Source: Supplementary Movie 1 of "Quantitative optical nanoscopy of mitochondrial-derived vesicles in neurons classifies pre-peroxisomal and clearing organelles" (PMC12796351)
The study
The authors use live STED super-resolution microscopy in cultured primary rat hippocampal neurons (from E18 embryos, used at 5-10 days in vitro) to measure the shape, size and behaviour of mitochondria and of small structures carrying mitochondrial outer membrane, which confocal microscopy cannot resolve.

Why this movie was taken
It is part of the basic description of mitochondria in living neurons; no drug treatment is stated. It shows mitochondria inside one neuronal process. For live imaging the outer mitochondrial membrane is labelled with the C-terminal localization peptide of OMP25 fused to a self-labelling Halo or SNAP tag carrying a dye; which tag was used here is not stated. Single panel, one colour: a black-red-yellow-white intensity scale, brighter meaning more outer-membrane signal. The membrane can appear as an outline around a darker interior. 18 time points, 60 s apart; the printed clock (min:s) runs from 00:00 to 17:00. Frames were smoothed with a Gaussian filter. Scale bar 0.5 µm.

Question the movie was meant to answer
How, if at all, do the shape and arrangement of the labelled outer membranes change over these minutes?

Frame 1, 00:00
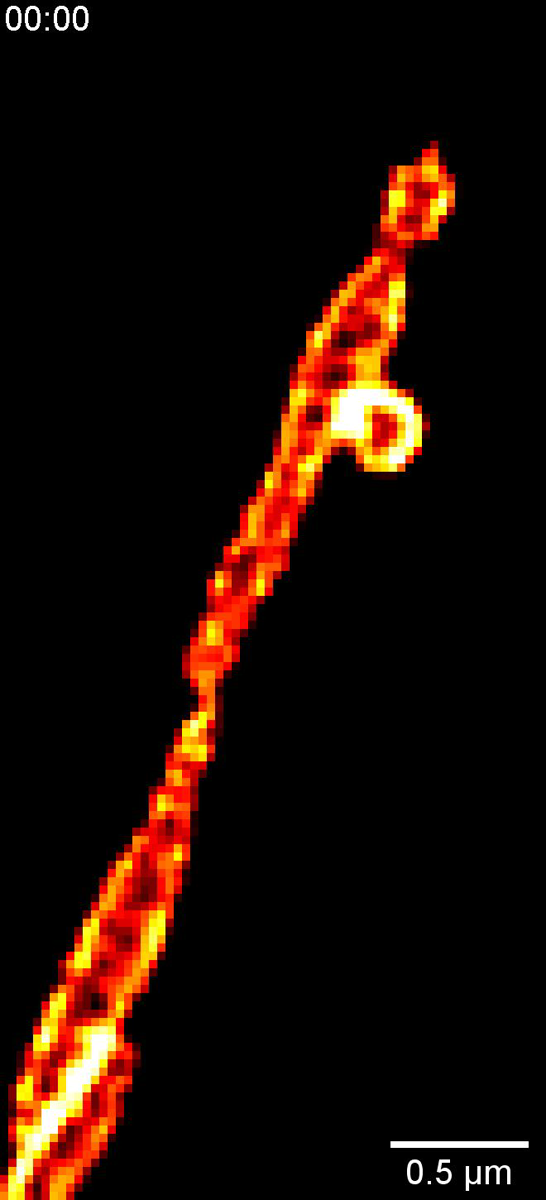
The neuron keeps long, thin mitochondria in its process, where they supply ATP and buffer calcium. From other work, these organelles are remodelled by motors on microtubules, by Drp1-driven fission and mitofusin-driven fusion, and by shedding small vesicles or compartments. OMP25's tail anchor reports only the outer membrane, so the matrix appears as a darker interior and the inner membrane's state cannot be seen. The experiment asks how this membrane is arranged, and whether it rearranges over minutes, at a scale confocal microscopy blurs.

At the start, the outer membrane encloses a slender tubule about 0.2–0.4 µm wide, running for roughly 4 µm with both walls resolved. It narrows midway to a neck under 0.1 µm, which could be a fission site, a stable constriction, or two mitochondria touching end to end. A second narrowing sets off a small bulb at the far tip. Beside the upper segment sits a ring about 0.3 µm across with a dim lumen, brighter than the tubule and brightest where they meet. It is probably a bud or a small outer-membrane compartment, but a separate organelle docked there would look similar. At the lower end, a bright line between two lumens suggests two mitochondria lying side by side, their membranes overlapping.

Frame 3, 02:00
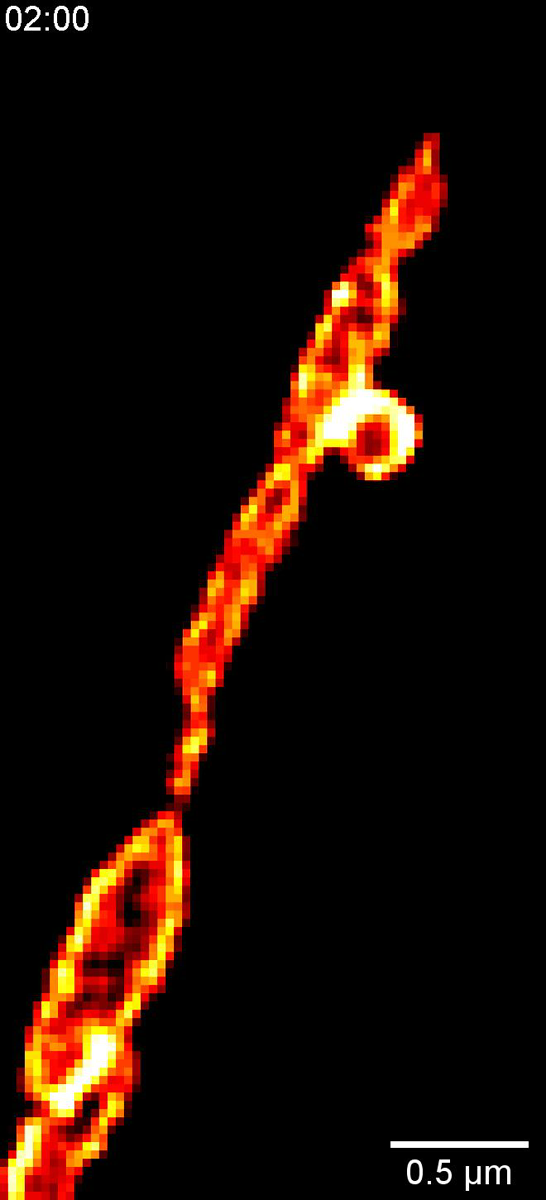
The lower mitochondrion is drawing itself into a compact body while the outer membrane above it thins to a tether. Nearly all of this happens in the second minute. The tapered shoulder becomes a blunt spindle about 1.1 µm long and 0.35 µm wide with a clearer lumen, joined to a thread about 0.4 µm long and 0.1 µm thick. The contents of the taper have probably moved into the body as it shortened and widened, through constriction, tension or motor pull; local swelling could also contribute.

The narrowest point now lies about 0.4 µm lower, so the original neck was not a fixed fission site. A faint signal still bridges the new one, which could be Drp1-driven constriction, but neither scission nor Drp1 is shown.

The body's lower end has also closed and pulled back, shortening the bright overlap. This supports two separate mitochondria lying side by side there. The bright ring stays attached, its lumen still open, so it is not a fleeting contact.

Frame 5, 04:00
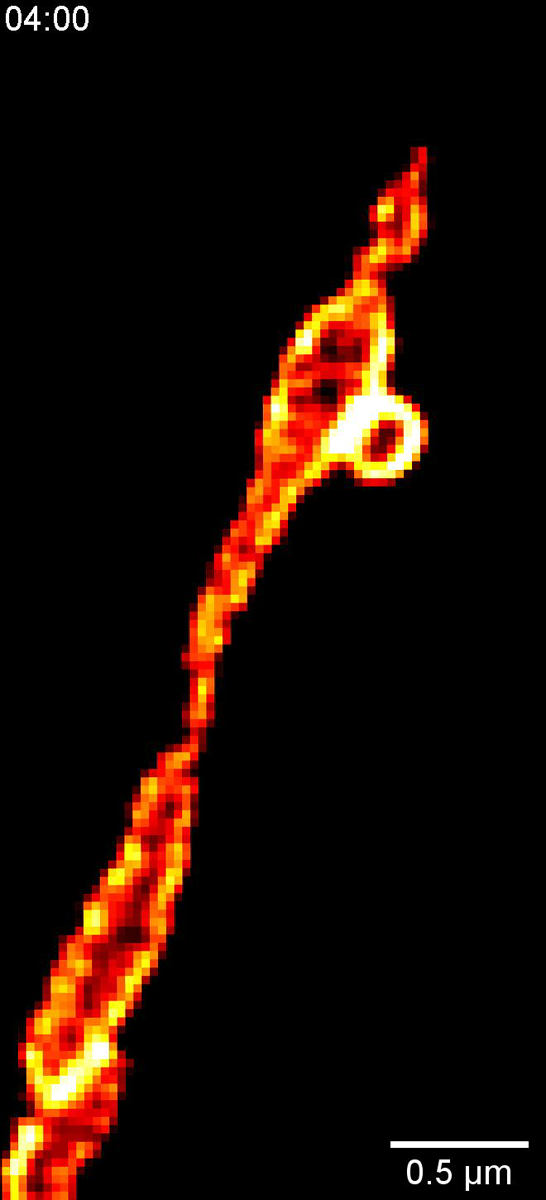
The outer membrane is redistributing width along the chain rather than progressing to a cut. Over both minutes the lower mitochondrion slims and re-extends about 0.25 µm toward the neck, largely undoing its earlier compaction. The narrowest point moves back with it, and the connecting thread shortens from about 0.4 to 0.3 µm. This reversal argues against steady swelling or a committed fission site, and favours changing tension, motor pull or a mobile constriction.

In the fourth minute the upper segment changes quickly: beside the ring it widens from about 0.25 to 0.35 µm into a spindle with a clearer lumen, while its lower part tapers and the neck to the tip bulb tightens. Contents have probably moved in from these flanks, as in the pearling described for other mitochondria; local water or ion entry is possible. Transfer across the central neck is not shown.

The ring persists beside the bulge, neither detaching nor being absorbed, so its attachment survives the remodelling of its neighbour.

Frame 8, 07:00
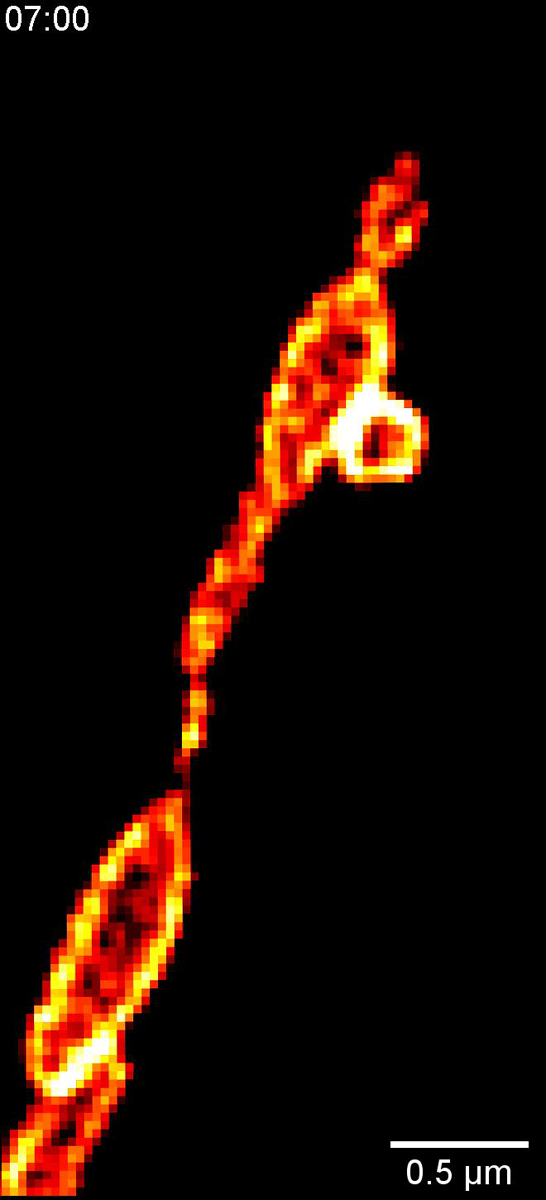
The upper mitochondrion is moving its contents back and forth along its length. By 05:00 the spindle beside the ring has largely collapsed and the tapered part below has widened. Between 06:00 and 07:00 the spindle returns to about 0.35–0.4 µm and that lower part thins again. This opposite, reversible change favours flow of matrix within a pearling tubule over lasting swelling, with membrane tension or motor pull as likely drivers. Such pearling can reverse without any division (reviewed in PMC13627768).

The lower mitochondrion compacts again, but progressively over the three minutes: its tapered shoulder retracts about 0.15 µm and it becomes a blunt spindle about 0.4 µm wide. Because both bodies are now wide together, exchange across the neck does not readily explain the change.

The connecting thread lengthens to about 0.4 µm and becomes beaded, its outer-membrane signal faintest just above the lower body. It thinned almost as far at 02:00, also when the lower body compacted, and then recovered, so this looks like a thread stretched by compaction more than a step toward a cut. The ring stays attached throughout, even when its neighbour's bulge shrinks, so its attachment does not depend on that bulge.

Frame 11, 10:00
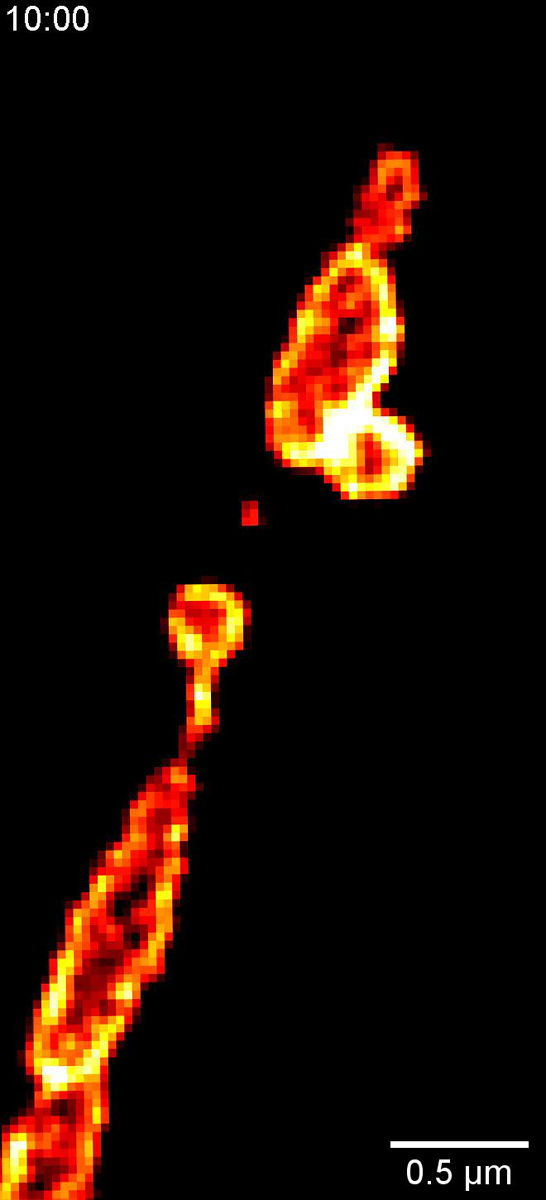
The outer membrane has parted, most likely by fission, at a new constriction rather than at the central neck. By 08:00 the upper mitochondrion rounds up to about 0.45 µm wide and pinches just below the ring, leaving the tubule below it as a slim segment on a tether under 0.1 µm thick. That link holds through 09:00. By 10:00 a gap of about 0.45 µm separates a blunt, closed upper end from the segment, which has collapsed from about 0.7 µm long into a bulb 0.3 µm across.

The recoil is one-sided: the upper end closes within about 0.05 µm of where it was, while the lower stump draws back about 0.4 µm. This fits release of a stretched tail better than a tether merely too faint to display, though faint signal is clipped to black. In other cells, tension drives thin mitochondrial tails to divide with help from Drp1 and ER tubules (PMC10998583); neither is labelled here. A speck about 0.09 µm across, near the resolution limit, appears in the gap on the tubule's former path. It is probably a tiny outer-membrane vesicle left at the cut, or a resealed scrap of tether.

The bulb stays stalked to the lower mitochondrion, favouring continuous membrane across the old neck over simple contact. The lower body lengthens, compacts and lengthens again, so its shape changes do not by themselves mark division. The ring stays with the upper mitochondrion, now beside its new end.

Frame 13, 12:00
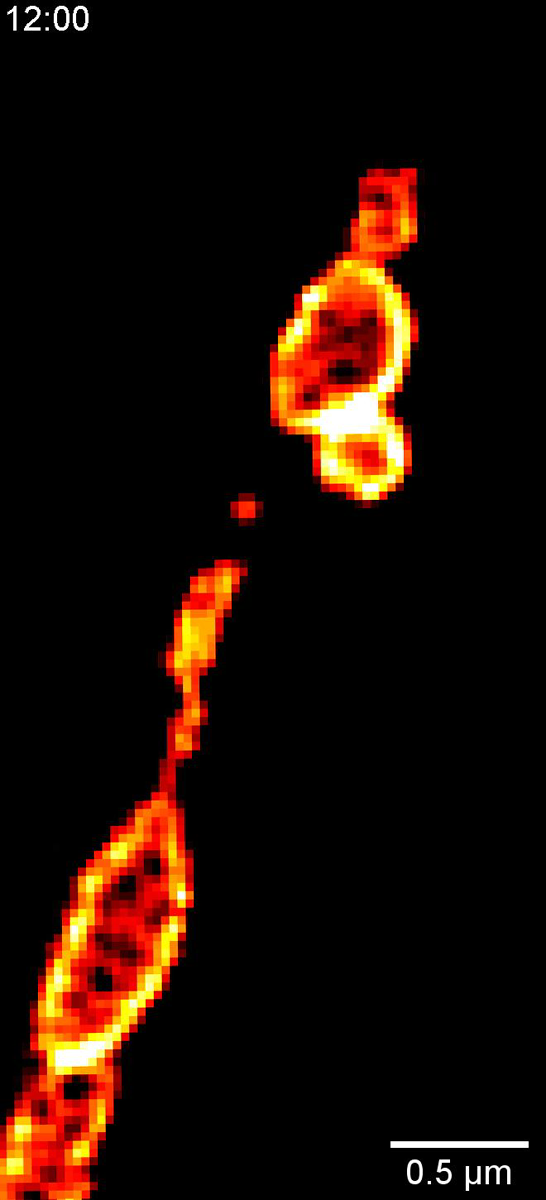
The parting holds for two more minutes without visible rejoining, and the two sides keep remodelling separately. The gap stays between about 0.4 and 0.5 µm. The speck persists within about 30 nm of the same place, touching neither side, which fits a tiny outer-membrane vesicle released at the division better than a tether still being pulled in; what it carries is unknown.

The bulb does not stay round. It narrows progressively into a spindle about 0.4 µm long and under 0.2 µm wide, its walls now too close to show a lumen, while its tip extends to about 0.12 µm from the speck. Motor pull or an undetected thread could draw it out. Some contents may have drained through the stalk, which remains beaded and faint but unbroken.

Between 11:00 and 12:00 both larger bodies shorten and widen to about 0.45 µm, the upper one by pulling its cut end back about 0.15 µm. A shared cytoskeletal or ionic influence is possible, but the two bodies have mostly changed width independently until now: only the lower was compact at 02:00, and only the upper widened sharply at 04:00. Coincidence is therefore at least as likely. The ring stays joined to the upper mitochondrion, now at its retracted end.

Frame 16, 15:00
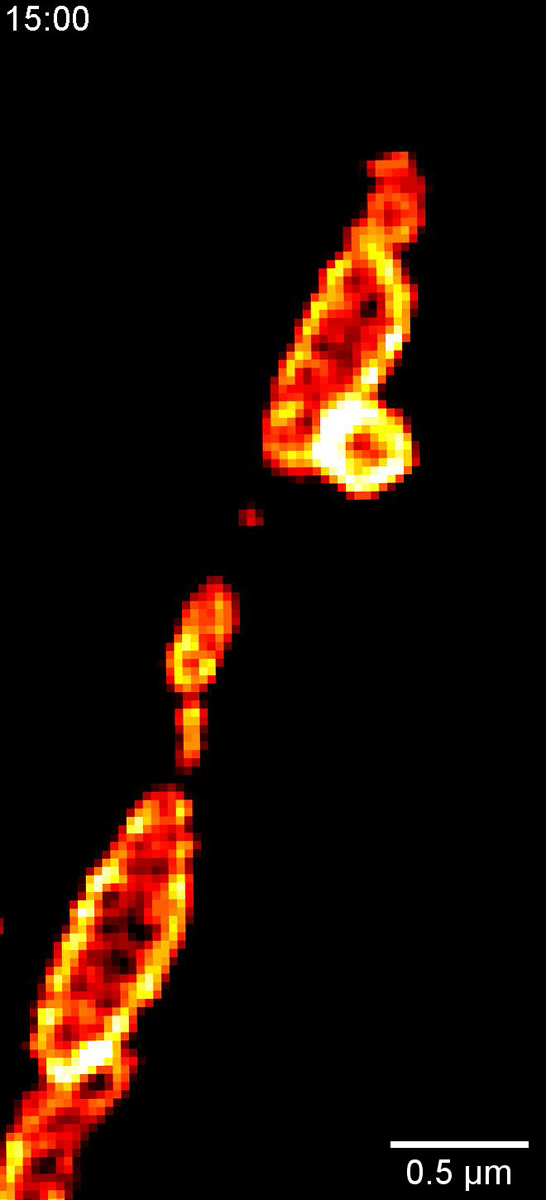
The two larger bodies now remodel out of step, and the stalk between the bulb and the lower mitochondrion thins until its outer membrane is momentarily undetectable. The upper mitochondrion re-extends from about 0.65 to 0.9 µm, mostly by 13:00, and slims. The lower one instead keeps compacting through 13:00, reaching about 0.5 µm, its widest so far, before it lengthens and slims from 14:00. This opposite behaviour weakens the idea of one signal driving both, and the reversal in each argues against lasting swelling.

The stalk behaves as it did before: it is nearly lost at 13:00, when the lower body is most compact, as at 02:00 and 07:00, and it recovers at 14:00. At 15:00 signal is missing just above the lower body over well under 0.1 µm, close to the resolution limit. A second scission is possible, but there is no clear recoil: the lower body's shoulder was already blunt at 14:00, and the bulb has widened only gradually, to about 0.2 µm. A tether below detection is the simpler reading of one frame.

The upper gap is still open, and the speck inside it is dimmer but in place; small brightness changes cannot be compared safely between frames scaled separately. The ring stays attached, beside the re-extended upper mitochondrion.

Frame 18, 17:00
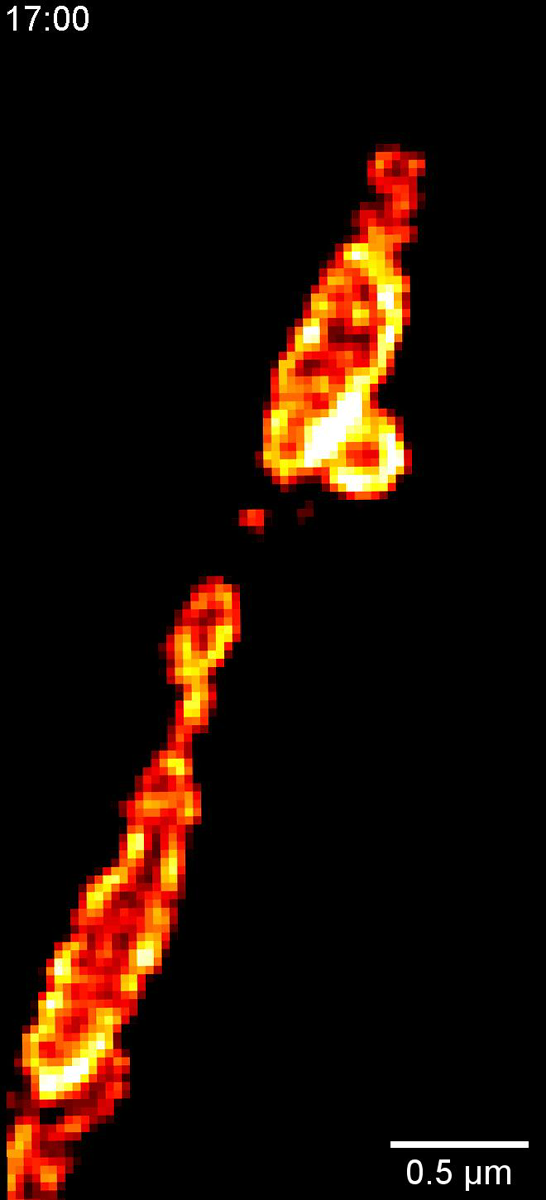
The bulb is joined to the lower mitochondrion by continuous outer membrane, so the missing signal at 15:00 was most simply a tether thinned below detection. By 16:00 the stalk runs unbroken, and the lower body has drawn back out into a taper about 0.1 µm closer to the bulb. It gains little more by 17:00, when a slight waist forms below its tip. The stalk thus refills as the lower shoulder re-extends, the same coupling seen after earlier compactions. Scission followed by mitofusin-driven re-fusion is possible, but single-colour outer-membrane signal cannot distinguish them.

The bulb rounds to about 0.26 µm with an open lumen at 16:00, then elongates again at 17:00 while still stalked, so rounding alone is not a sign of scission.

The upper gap, by contrast, has stayed open since 10:00, still holding the speck within about 40 nm of where it first appeared. In the last minute the two ends approach: the gap narrows from about 0.5 to just under 0.4 µm as the upper mitochondrion pushes its cut end back toward the speck. A second, much fainter spot shows near the ring at 17:00, in one frame only, too little to call a new vesicle. Fission remains the best reading for this gap, although a hidden tether cannot be excluded. The ring stays attached to the end, its origin unresolved.

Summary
Neuronal mitochondria supply ATP and buffer calcium. In this process, the outer membrane behaves as a soft, deformable tube whose width shifts within a minute. At 00:00 it forms a nearly continuous chain about 4 µm long, with a narrow central neck, a tip bulb and a bright attached ring. From 02:00 to 07:00 both main bodies reversibly compact and extend while the narrowest point wanders. In the upper one the spindle widens as the tubule below it thins, which favours pearling and flow of contents over lasting swelling, although motor pull or ion entry could contribute. From 08:00 the upper mitochondrion pinches just below the ring. By 10:00 the membrane has parted there, probably by fission: the lower stump recoils about 0.4 µm into a bulb stalked to the lower mitochondrion, and a speck about 0.09 µm across, probably a tiny mitochondria-derived vesicle, remains between the two ends. Both bodies are compact at 12:00; the upper then re-extends while the lower compacts further to 13:00 before following. At 15:00 the stalk appears broken, but by 16:00 it is continuous again, so that gap was probably a tether too thin to detect. The upper gap and its speck persist to 17:00. The ring remains attached throughout, and neither Drp1 nor mitofusin is labelled.

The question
The outer membranes change shape within a minute and their arrangement changes at least once. Tubules become spindles and recover (00:00, 04:00), and the continuous upper tubule separates into two parts about 0.4–0.5 µm apart with a tiny membrane structure left between them (10:00, persisting at 12:00 and 17:00). The ring and tip bulb keep their places in the chain. The movie answers clearly for shape and only partly for arrangement. Lasting separation with recoil makes fission the best reading, but faint signal is clipped to black, so a tether below detection cannot be excluded, nor can breakage by tension. The reconnection after 15:00 does not establish fusion. Outer membrane alone cannot show matrix continuity, and one process cannot show how common these events are. Repeated illumination is also a concern: in dye-stained fibroblasts, laser exposure by itself produces beaded mitochondria (PMC11853634), and this movie has no low-light comparison.

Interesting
1. The division seems to leave a tiny vesicle. The speck appears in the same frame as the gap, on the tubule's former path, and stays within about 40 nm for seven minutes, touching neither end. It is close to the resolution limit, so its size is an upper bound and its contents are unknown. In other cells, tension on thin mitochondrial tails produces divisions and matrix-free vesicles (PMC10998583). Faster imaging with matrix, inner-membrane and ER labels would show how it forms and what it carries.

2. The lasting break spares the thin central neck, which nearly vanishes whenever the lower body is most compact (02:00, 07:00, 13:00) and recovers each time. Thinness alone may therefore not mark a division site. I am fairly confident of the position, less of scission. Live Drp1 and ER imaging, with Drp1 inhibition, could separate regulated cutting from mechanical rupture.

3. The ring stays attached for 17 minutes at a constant width of about 0.3 µm, brightest at its contact, and the membrane parts just below it. It may be a stable outer-membrane compartment or a docked small mitochondrion. In a two-colour movie from the same study, a round body rich in outer membrane but without visible inner-membrane marker stays beside a mitochondrion for minutes, which makes the first option plausible here. Persistence is certain; identity and any link to fission are not. Matrix and inner-membrane labels, photobleaching of the ring, and many more divisions would test this.

